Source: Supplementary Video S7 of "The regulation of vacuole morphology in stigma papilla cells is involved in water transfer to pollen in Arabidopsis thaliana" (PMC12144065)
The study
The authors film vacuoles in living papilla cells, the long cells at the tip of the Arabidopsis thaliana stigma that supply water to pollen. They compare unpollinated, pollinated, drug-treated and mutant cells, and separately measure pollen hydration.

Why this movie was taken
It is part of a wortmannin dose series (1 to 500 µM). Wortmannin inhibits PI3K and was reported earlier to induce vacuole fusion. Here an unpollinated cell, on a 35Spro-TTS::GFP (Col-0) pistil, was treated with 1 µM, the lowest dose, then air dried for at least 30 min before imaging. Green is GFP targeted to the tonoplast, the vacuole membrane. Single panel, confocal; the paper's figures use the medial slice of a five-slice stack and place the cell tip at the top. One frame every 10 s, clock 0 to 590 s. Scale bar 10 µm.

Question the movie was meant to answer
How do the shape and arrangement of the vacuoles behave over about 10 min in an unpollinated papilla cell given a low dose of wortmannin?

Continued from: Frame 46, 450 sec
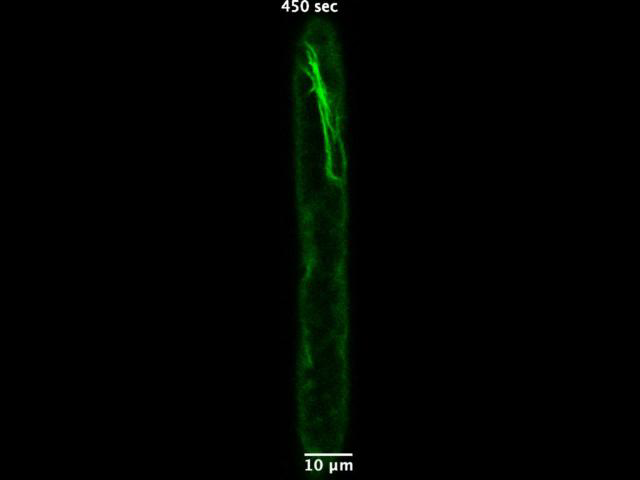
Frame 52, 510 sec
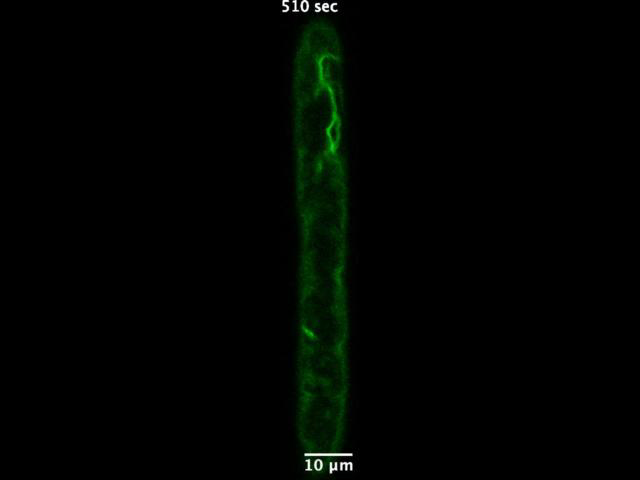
The papilla resolves its dense bundle back into separate tonoplast sheets, then folds and shortens it again. By 460 s three lengthwise membranes are distinguishable, so the bundle was closely packed membrane, not fused, and the tip vacuole's interior is clearly dark again. That recovery, about 30 s after the profile had nearly vanished, favours displacement by cytoplasm over lost water. By 480 s two of the membranes diverge, with one bordering the tip vacuole and the other the flank vacuole, and cytoplasm probably fills the gap between them. Short spurs at the strand's lower part become a ladder of loops toward the flank by 490 s, probably where streaming gathers slack membrane.

The fastest change follows: by 500 s the tip vacuole's border is replaced by one kinked strand, and a rounded dark compartment lies on its other side. By 510 s the strand's upper end has moved about 3 µm baseward, a narrow closed loop has formed lower down, and its foot is about 5 µm nearer the tip than at 450 s.

A faint oblique boundary still runs from the strand's foot to the opposite flank through about 500 s, so the flank and basal lumens stay apart in this slice, and by 510 s broader haze lies there. A faint basal partition appears from 480 s and breaks up by 510 s, when a short bright membrane appears on its tip side. At 1 µM, remodelling persists.

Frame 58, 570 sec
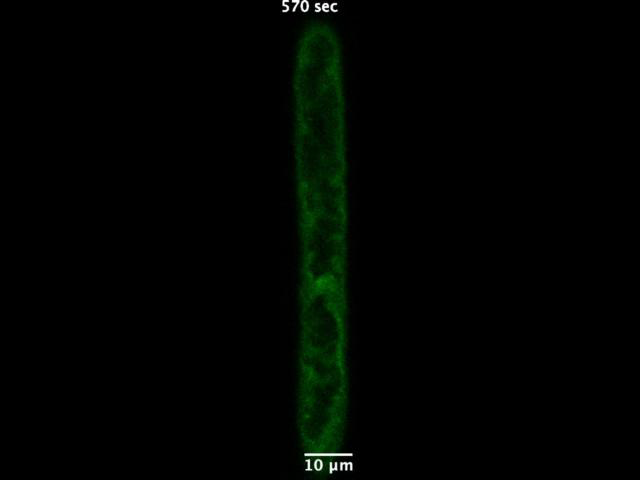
The papilla pulls its kinked strand straight, then loses its sharp transvacuolar membranes from the slice, leaving cytoplasm around smoother, dimly outlined lumens. By 520 s the strand's upper end reaches about 2 µm farther tipward and its lower loop has closed into a line, as if streaming drew it taut. Meanwhile, the short basal membrane lengthens and shifts about 2 µm baseward.

By 530 s both have vanished. The cell outline keeps its position, and a membrane along one flank stays in view through the same step, which argues against a large tilt. Local collapse, movement out of the slice or a small focal step all remain possible. A faint hazy band still closes the upper lumen below, so its open interior is not evidence of fusion.

Changes then look slower, perhaps because streaming has weakened or sharp folds are no longer in view. From 550 s a hazy bulge on one flank grows into an arch across most of the cell by 570 s, capping a rounded basal lumen. This is probably a new cytoplasmic bridge, so the lower half is being divided again rather than simplified.

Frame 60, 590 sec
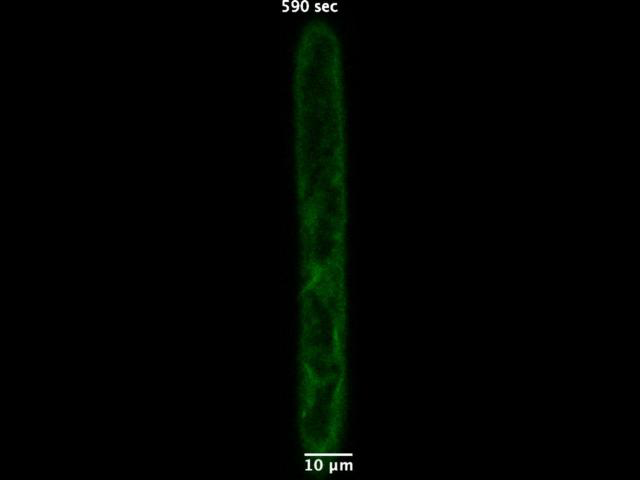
The papilla is drawing its cytoplasmic bridge into a sharper strand and dividing the basal lumen again, so remodelling continues to the end of the movie. By 580 s the arch's broad patch of tonoplast has condensed into a small knot. By 590 s it has become an oblique band anchored on one flank, with haze filling the bridge to the other. Streaming probably stretches folded membrane toward that anchor.

Below, a short membrane appears on the opposite flank at 580 s and is longer by 590 s, when a Y-shaped partition sharpens across the basal lumen. The return of distinct membranes within 10 to 20 s weakens my suggestion that streaming had slowed after 530 s, although refocusing could contribute.

The tip lumen stays wide and smooth, yet compartments persist below it. Over about 10 min, 1 µM wortmannin neither stops tonoplast movement nor produces lasting simplification in this slice. One treated cell cannot exclude a subtler effect.

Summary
A papilla's vacuoles hold most of its water. Their tonoplast is a fluid boundary that thin cytoplasmic strands can push, fold and stretch. Here the tonoplast kept changing shape within 10 s steps, probably through actin-driven streaming, though actin was not labelled. At 0 s, folds formed a dense mid-cell bundle. The area of bright folds in the slice then fell by about 80% by 90 s and recovered to about 70% of its starting value by 200 s, so it was not simply bleached. By 100 s folds lay along an oblique strand, with rung-like folds toward the base. By 200 s the folded zone had moved tipward, its lower end by more than 20 µm. The strand changed anchors between 240 and 320 s. Around 390 to 410 s, membranes divided the upper half into several compartments. They gathered into a bundle at 450 s, then separated again by 460 s. Sharp membranes left the slice at 530 s, without a visible shift of the cell. A cytoplasmic bridge grew by 570 s, and partitions crossed the basal region at 590 s. Apparent simplifications did not last.

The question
The movie answers partly. In this cell, vacuole shape and arrangement stayed highly dynamic for about 10 min at the stated 1 µM wortmannin, with no lasting change to one simple vacuole. Mobility is clear from 0, 100 and 200 s, and separate compartments are clear at 410 s. The bright cap between the flank and basal lumens was lost by 440 s, but a faint boundary remained there until about 500 s, so even this was not a clear fusion. The paper's mock-treated cell (Video S3) remodels in the same way: frame-to-frame similarity inside the cell is 0.65 over 10 s in both. In the 500 µM cell (Video S6) it is 0.85, and over 60 s it is 0.70 against 0.20 here and 0.36 in mock. That cell begins with one wide, nearly unfolded lumen. So this cell resembles mock rather than the highest dose. With one cell per movie, this cannot exclude a subtler effect or show that 1 µM reached its target, and a single slice cannot tell fusion from lumens joined out of plane.

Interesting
1. Folded tonoplast travelled and reversed as a group (100 to 200 s), instead of spreading evenly. It may be a mobile membrane reserve that lets vacuoles change shape without new membrane; a reservoir role has been proposed for tonoplast bulbs in stressed tobacco cells [PMC1190192]. Confidence is moderate for the movement, low for the role. Fast z-stacks with an actin marker, latrunculin or myosin mutants would test the driver.

2. Tightly packed membranes formed one bundle at 450 s and resolved into separate sheets by 460 s. Paired membranes that closed into a line at 210 s also looked partly separate by 240 s, though the strand shortened meanwhile. Close contact may therefore be reversible without fusion. Confidence is moderate for the bundle, low for the pair. A photoactivatable lumen marker would show whether contents mix, and super-resolution imaging whether membranes touch.

3. The tip vacuole's dark profile halved by 420 s, was almost gone at 440 s and was clear again by 460 s. Cytoplasm may displace vacuole at the site where pollen lands, affecting local water supply. Confidence is moderate for displacement, low for function. Three-dimensional volume measurements with a lumen dye, paired with pollen hydration timing, would test this.

